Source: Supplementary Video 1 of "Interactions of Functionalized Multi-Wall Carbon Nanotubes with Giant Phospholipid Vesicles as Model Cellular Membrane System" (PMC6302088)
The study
The authors mix giant unilamellar vesicles (GUVs), a cell-free model of the cell membrane, with multi-walled carbon nanotubes that are oxidized, pristine or alkyl-functionalized, and test how surface chemistry affects the interaction with the membrane and its mechanics.

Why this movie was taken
It shows the alkyl-functionalized condition. The opening title card reads egg-PC (egg phosphatidylcholine) giant vesicles with alk-MWCNTs, 2 µg/mL. These nanotubes carry covalently attached 8-carbon chains that make them more hydrophobic. The view is a single grey-scale panel, apparently phase contrast, with no colour marker; contrast comes from sucrose solution inside the vesicle and glucose solution outside. Scale bar 25 µm. No clock is printed, and the frame interval and any time compression are not stated. The paper does not say that an electric field is applied in this movie.

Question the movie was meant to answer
What can be seen on or in a vesicle exposed to these nanotubes, and does anything about it, or the vesicle's shape, change over time?

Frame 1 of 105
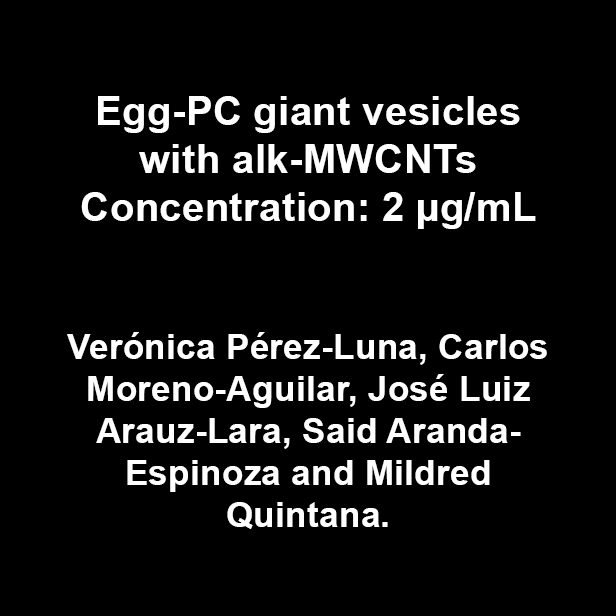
The system is a giant unilamellar vesicle, a single egg-phosphatidylcholine bilayer closed around sucrose solution and surrounded by glucose solution. It has no cytoskeleton, proteins or metabolism, so anything it does must come from lipid physics, osmosis and whatever binds to it. Egg PC is a mix of saturated and unsaturated chains that is fluid at room temperature: lipids diffuse freely within each leaflet, the sheet bends easily but stretches very little, and sugars cross far more slowly than water. A vesicle with spare area therefore undulates thermally, while one short of area is pulled into a taut sphere.

The added partner is a multi-walled carbon nanotube bearing 8-carbon chains. Those chains should favour the bilayer's oily core over water, but they also favour other nanotubes, so bundles could form in solution, stick to the surface, insert, or draw lipid onto themselves. Any of these could alter membrane area, tension or curvature. Single tubes are probably too thin to resolve here, so visible objects could be nanotube aggregates or lipid structures, and contrast alone may not separate them.

This frame is only the title card, confirming egg PC and 2 µg/mL alk-MWCNTs; no vesicle is shown, so its starting state is still unknown.

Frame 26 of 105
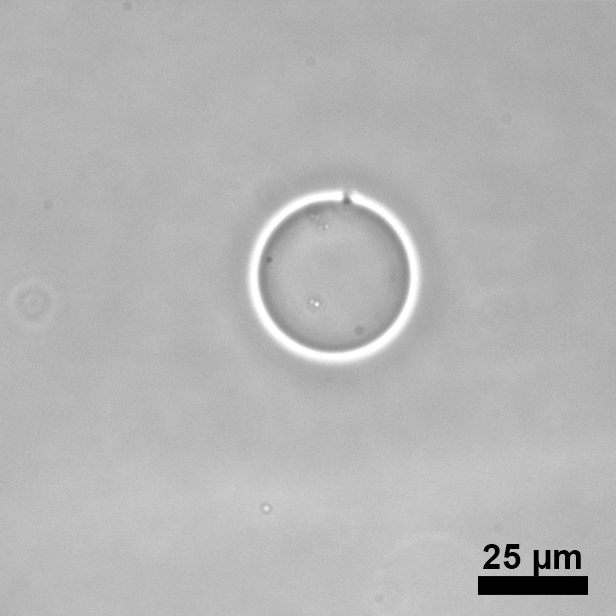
The egg-PC vesicle is intact and holding its sucrose: its membrane closes a nearly perfect circle about 36 µm across, and the strong phase halo means the inside and outside sugars have not mixed. No bulge or undulation is visible, so the bilayer probably has little spare area and surface tension keeps it spherical, although the halo could hide small fluctuations.

The vesicle is not bare. A dark body, roughly 1–2 µm wide, sits at its edge and interrupts the halo. An open pore would also interrupt the halo, but in other work electrically opened pores of 0.5–5 µm in phosphatidylcholine vesicles last only about 50 ms (PMC8188222), so an attached particle is more likely. Smaller dark and bright spots, one a close pair, appear within the outline. Most could lie in the lumen or on the membrane above or below focus, but a single view cannot exclude that some lie in front of or behind the vesicle. They could be alk-MWCNT aggregates, as the alkyl chains would favour membrane binding, or lipid clumps. With no earlier view of the vesicle, nothing shows when they arrived.

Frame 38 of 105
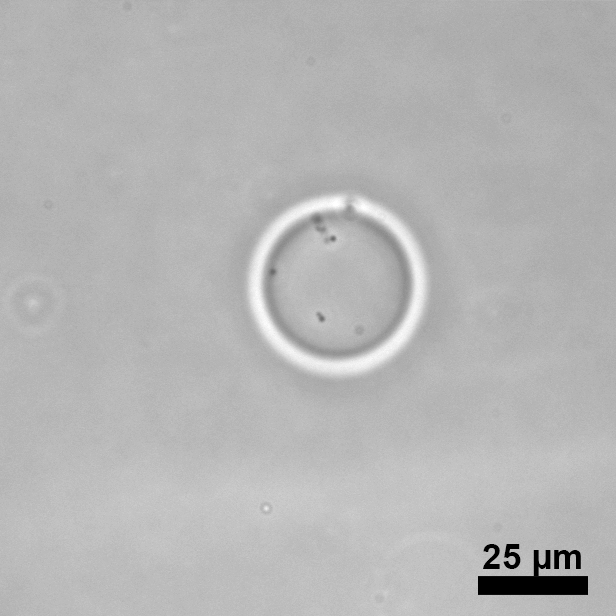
The vesicle keeps its round outline and sugar contrast. It drifts about 2 µm and carries its particles along, which suggests that they are attached to the membrane. The wider halo and the spots turning from bright to dark come from refocusing, since a motionless object outside the vesicle changes at the same moment; the bilayer has not swollen and no new particles have clearly bound.

The edge body, the chain of spots beside it, the left-hand spot and the lower pair keep roughly the same arrangement. Particles free in the lumen would be more likely to scatter independently. Those seen over the vesicle's face move slightly farther than the edge body, as they would if the vesicle were also rolling. The lower pair pivots by roughly 20° without separating, consistent with a small aggregate held on a fluid bilayer. These may be alk-MWCNT bundles, but lipid debris remains possible.

The faint lower-right spot stays still while the vesicle moves and does not respond to the refocusing, so it lies neither on nor inside the vesicle and is probably in the light path. A small free speck beside the vesicle drifts the same way about three times as fast, the first sign that the surrounding glucose solution is flowing.

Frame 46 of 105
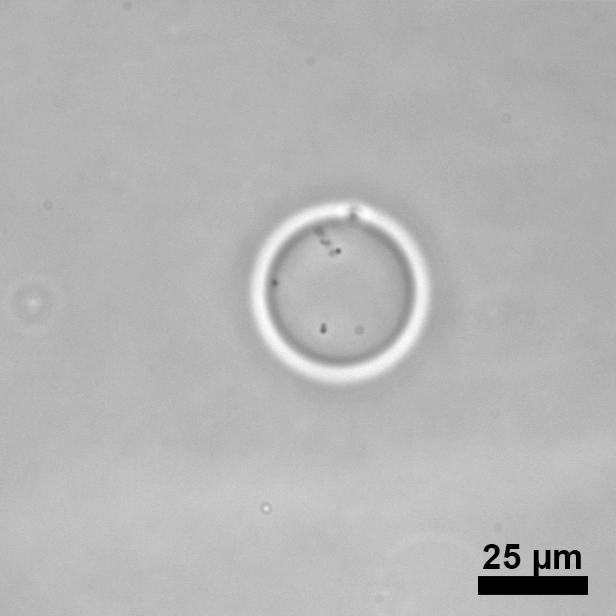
The surrounding solution carries the vesicle slowly along as a closed sphere, and its attached particles now strengthen the case that it is also rolling. It moves almost 2 µm with no measurable change in diameter or sugar contrast, so the bilayer neither leaks nor gains visible spare area.

A free speck outside it drifts about 6 µm in nearly the same direction, while a blurred object that shares the sample's focus stays put. The chamber is therefore still and the glucose solution is flowing, which is the likely driver. Most other fixed spots do not respond to focus and are probably in the light path.

The chain of particles and the lower pair advance about 1 µm farther than the vesicle's centre, while the body at the edge keeps pace with it. That is what rotation about a horizontal axis would do. Sucrose makes the vesicle heavier than the glucose around it, so it probably rests near the chamber floor; if it rolls there, the faster particles lie on its upper half.

The lower pair pivots through the drift direction and ends about 25° beyond it, its members still together. The particles could be alk-MWCNT aggregates, but their motion shows attachment, not composition. No new binding, budding or pore is visible.

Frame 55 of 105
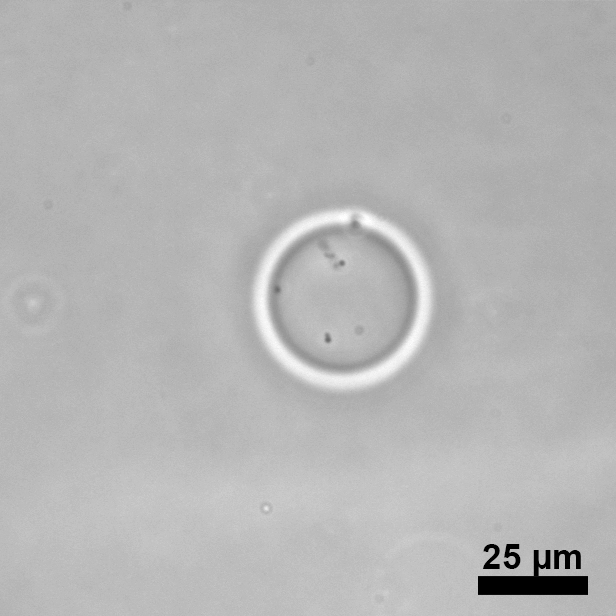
The vesicle keeps rolling as a closed, unstrained sphere, and its particles show that the bilayer carries them without locking them rigidly in place. The centre drifts about 1.6 µm with no measurable change in diameter or halo, so sucrose is still retained and no spare area appears. The left-hand spot, near the vesicle's side, advances about as far as the centre, as expected close to a horizontal rotation axis. The chain advances roughly 1.3 µm farther than the centre, close to what rolling with little slip would give near the top of the sphere.

The lower pair gains less, so the chain and pair come about 0.7 µm closer. Small particles sliding or diffusing in fluid egg PC could do this, though a difference in depth might contribute. The pair first tilts farther from the drift direction, then swings back to it and partly away again, so it is probably rocking thermally rather than turning steadily. No particle visibly joins, detaches or enters.

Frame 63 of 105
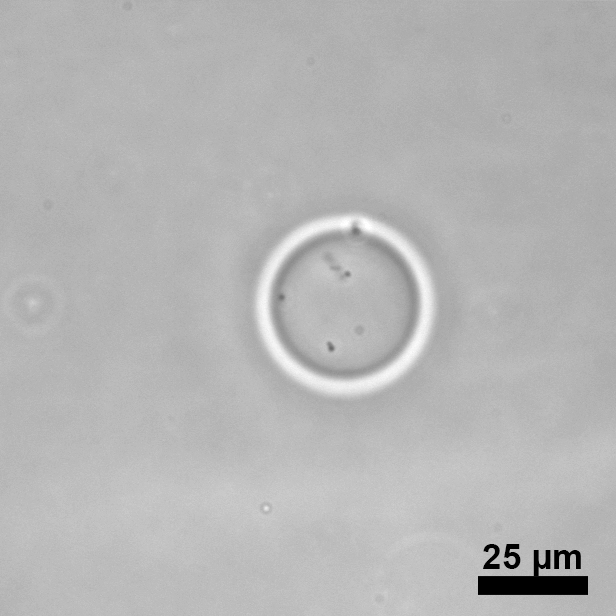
The vesicle keeps rolling slowly as a closed sphere, with no sign that the bound material is disrupting the egg-PC bilayer. Its centre moves about 1.4 µm while its diameter and phase halo stay constant, so sucrose remains inside and no spare membrane area shows as bulges or undulations.

The chain of particles again advances about 1.4 µm farther than the centre, the pattern expected of near-slip-free rolling if it lies on the upper half. The edge body roughly keeps pace with the centre. The left-hand spot now gains slightly, so it probably sits a little above the rotation axis.

The lower pair gains only about half as much as the chain, narrowing the gap between them a little further. A rigid shell would carry particles at similar depths together, so the pair is probably sliding or diffusing in the fluid bilayer, although its true depth is unknown. The pair tilts slightly but stays together, and no new binding, detachment, budding or pore appears.

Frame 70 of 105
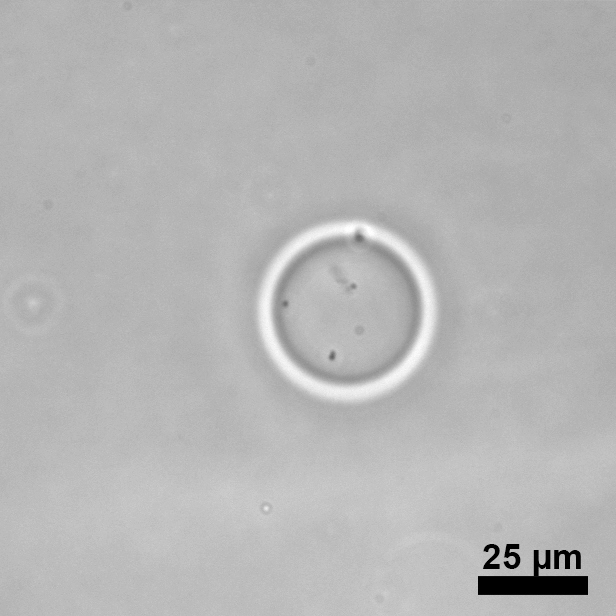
The vesicle continues rolling as a closed sphere, and focus now independently supports the idea that the chain is rising toward its top. The chain advances about 1.6 µm farther than the vesicle's centre, and its trailing end fades and blurs, while the motionless object outside that earlier responded to refocusing looks unchanged. The chain is therefore probably leaving the focal plane, as forward rolling would carry a particle on the upper rear surface.

The lower pair stays sharp but gains only about 0.7 µm on the centre, so it again moves closer to the chain. Its position nearer the rim would slow it only slightly on a rigid sphere, so sliding in the fluid bilayer or uneven membrane flow is a better guess than depth alone. The pair starts nearly along the drift direction and swings about 35° away from it without separating, a further rocking motion.

Diameter and halo hold steady while the centre drifts about 1.4 µm: the egg-PC membrane still retains its sucrose, with no visible bud, pore or new binding. Nothing here identifies the particles as alk-MWCNTs.

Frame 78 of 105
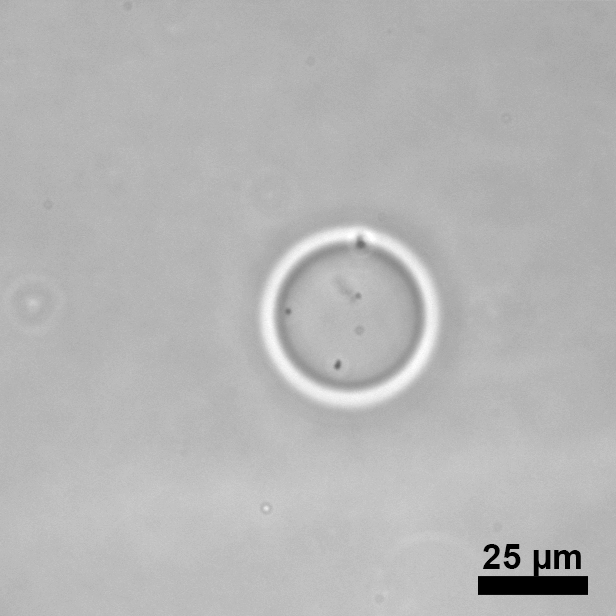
The vesicle keeps rolling as an intact sphere, and this time its bilayer carries the particles almost as a rigid shell would. The centre drifts about 1.5 µm; the leading spot of the chain gains a further 1.0 µm and the lower pair about 0.9 µm, so the gap between them barely changes. The left-hand spot gains only about 0.4 µm, as expected nearer the rotation axis.

The chain gains less than before while the pair gains about as much or slightly more. Steady rolling should slow the pair gradually as it moves down the front upper surface, but would hardly slow a chain still climbing toward the top. Random sliding in fluid egg PC added to rolling could explain the uneven steps better than a constant membrane flow between the two, though differences of 0.2 µm are near the measurement error and the true depths remain unknown.

The chain's trailing part blurs further while the pair stays sharp, which fits the chain rising out of focus. Diameter and halo are unchanged, so sucrose is still retained, with no visible binding, detachment, bud or pore.

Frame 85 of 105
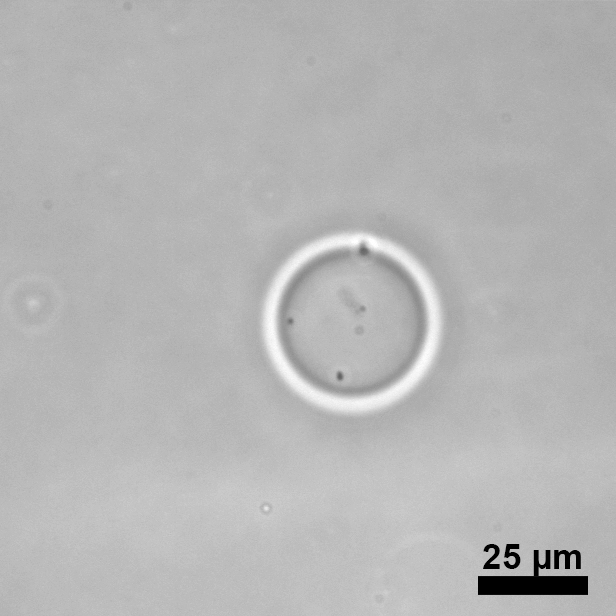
The vesicle rolls on as a taut, sealed sphere, and its particles again move almost as if fixed to a rigid shell. Its centre drifts about 1.5 µm; the chain's leading spot gains roughly 1.5 µm on it, the lower pair about 1.1 µm and the left-hand spot about 0.8 µm. That ranking fits nearly slip-free rolling, with the chain near the top and the others lower on the upper surface. The left-hand spot gains about twice as much as in the last interval, but its gain has gone up and down before, so this is no clear sign of steady lifting from the axis level. The edge body gains only slightly, consistent with a place near the trailing equator.

The chain-to-pair gap barely changes, so little sliding in fluid egg PC is needed here. The pair swings back toward the drift direction, probably thermal rocking. The chain also nears a faint spot that stays fixed while the vesicle moves; it is not on the membrane, so this is not aggregation.

Steady diameter and halo show no leakage, budding or visible new binding.

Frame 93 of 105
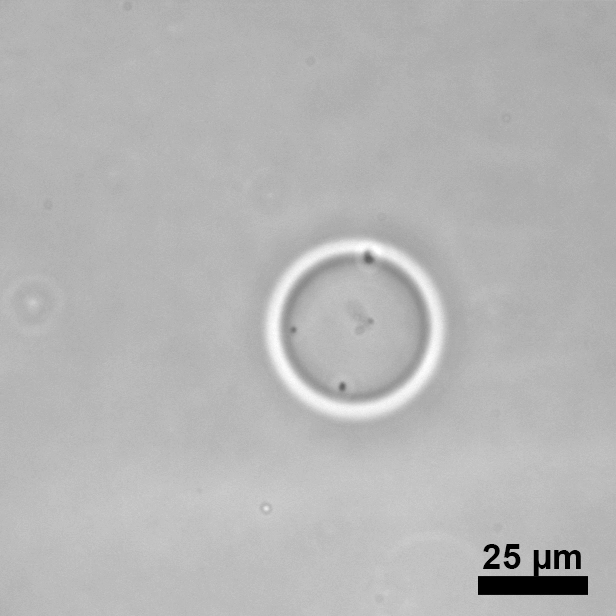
The vesicle keeps rolling as a taut, sealed sphere, and the chain of particles is now close to its top. The centre drifts about 1.5 µm with an unchanged diameter and halo, so sucrose is retained. The chain's leading spot gains about 1.8 µm on it, slightly more than slip-free rolling of a rigid sphere could give even at the very top, so the chain probably slides a little forward as well. The lower pair gains about 1.1 µm and the left-hand spot and edge body roughly 0.6 µm each.

These gains are not parallel: the chain also moves almost 1 µm sideways relative to the pair. Rolling about one horizontal axis on a rigid shell would not do this. A slow spin about the vertical could account for much of the sideways motion of the pair and edge body, which lie far from such an axis, but not for the chain near the axis, so the fluid egg-PC bilayer probably also lets the chain slide or flows unevenly.

The chain's blurred tail now crowds the stationary background spot, which does not follow the vesicle, so the two are passing, not binding. No membrane particle visibly joins or leaves.

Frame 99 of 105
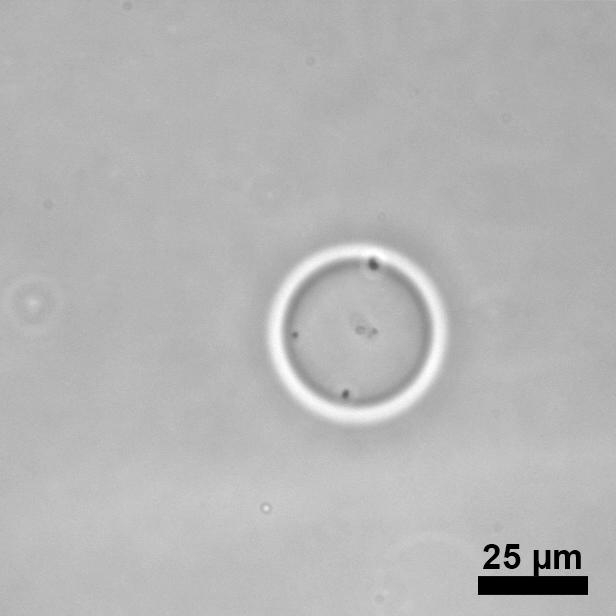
The vesicle keeps rolling as a taut, sealed sphere, and the chain of particles has now reached roughly the top of its path. The centre drifts about 1.2 µm with an unchanged diameter and halo, so the bilayer still holds its sucrose. The chain's leading spot gains another 1.3 µm and passes alongside the stationary background spot without dragging it, which confirms passing rather than binding. That spot did not respond when the focus changed earlier, so it is probably in the light path rather than in the sample.

The lower pair gains only about 0.7 µm, so its gap to the chain narrows again. Slowing is expected as rolling carries it toward the leading rim, although some sliding in fluid egg PC may add to it. The edge body moves slightly inward and looks more distinct, as if starting to rise from the trailing equator.

The left-hand spot gains only about 0.2 µm, much less than it did two intervals ago; small sliding or measurement error could account for such swings. The particles stay attached, with no visible pore, bud or new binding.

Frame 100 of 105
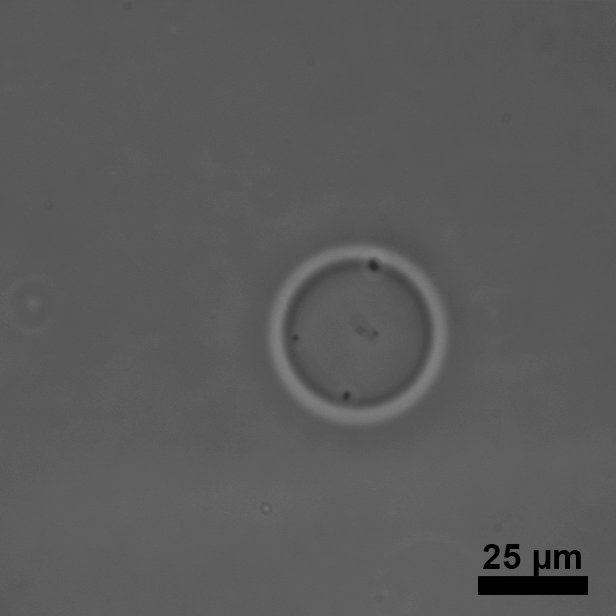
The vesicle is still a taut, sealed sphere, and nothing about its membrane visibly changes in this single-frame step. The whole field darkens by about half, background and halo together, so this is a fade or a drop in illumination. It is not sucrose leaking out: mixing of the sugars would weaken the halo relative to its surroundings, yet their ratio is roughly kept and the diameter is unchanged.

The edge body, lower particles, left-hand spot and chain stay attached and shift by only about half a micrometre or less in the drift direction, consistent with continued slow rolling but too little to separate sliding in fluid egg PC from measurement error. The chain stays near the top of the sphere beside the stationary spot, which is now harder to distinguish in the dimmer image. Its fainter look should not be read as detachment, and no pore, bud or new binding is visible.

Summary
The egg-PC vesicle is a fluid bilayer sealed around sucrose; with no cytoskeleton, it moves only by gravity, flow and thermal forces. After the title card (frames 1–25), it appears at frame 26 as a sphere about 36 µm across, already carrying dark particles. No clock is given, so timing is by frame.

From frames 26 to 99 the vesicle drifts about 14 µm without measurable change in diameter, outline or sugar contrast; changes in halo and spots in frames 26–29 come from refocusing. Its particles travel with it, so they are probably attached. Between frames 46 and 100 the centre moves about 10 µm and the chain of particles about 20 µm, as expected near the top of a sphere rolling with little slip. The lower pair, left-hand spot and edge body gain less, partly because they sit nearer the rim. The solution around it is flowing: from frames 30 to 98 a free speck drifts about 42 µm in the same direction while the vesicle moves 13 µm and an out-of-focus object in the sample stays still. Flow is therefore the likely driver. The dimming at frame 100 leads to black frames at 101–105; it affects the whole field and is not sucrose leakage.

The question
The movie answers partly. The vesicle carries a rim body (frames 26–100), a chain, a closely spaced pair and a left-hand spot. Their shared motion from frames 38 to 99 supports attachment, but cannot place them on the inner or outer leaflet. One faint spot seen through the vesicle stays fixed and ignores refocusing, so it is probably in the light path (frames 26–99). The particles' positions change through rolling and some sliding or uneven membrane flow; the vesicle's shape does not visibly change, and no pore, bud or new binding appears. Whether the particles are alk-MWCNT aggregates or lipid debris, and whether nanotubes cause anything here, remains open: there is no label, pre-exposure view or untreated vesicle.

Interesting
1. The vesicle rolls in a flow (frames 29–99). The chain's advance matches nearly slip-free rolling, but the other particles suggest less rotation. A fluid membrane circulating around the vesicle (tank-treading) would look similar; in simulations of adhered vesicles in shear flow it was the only mode seen, with the membrane almost still at the wall (PMC13597639). Rotation and flow are fairly certain; the degree of slip and any effect of nanotubes on floor friction are not. Tracking vesicles with and without nanotubes under controlled flow, with side views or interference imaging of the contact, would test this.

2. The particles do not move quite as on a rigid shell: the chain-to-pair gap falls from about 18 to 16 µm (frames 46–99), the chain shifts sideways by frame 93, and one rigid rotation fitted to all four particles misses some positions by up to about 1 µm. This could be sliding in the fluid bilayer or uneven membrane flow. Confidence is moderate, since depth is unknown. Three-dimensional tracking, repeated with gel-phase lipid, should show whether fluidity is needed.

3. The chain keeps a length of about 6 µm and the pair stays together while rocking (frames 46–85). A nanotube bundle, linked aggregates or a beaded lipid tubule could each do this. Persistence is fairly certain, identity is not. Raman imaging combined with a fluorescent lipid could distinguish carbon from lipid.

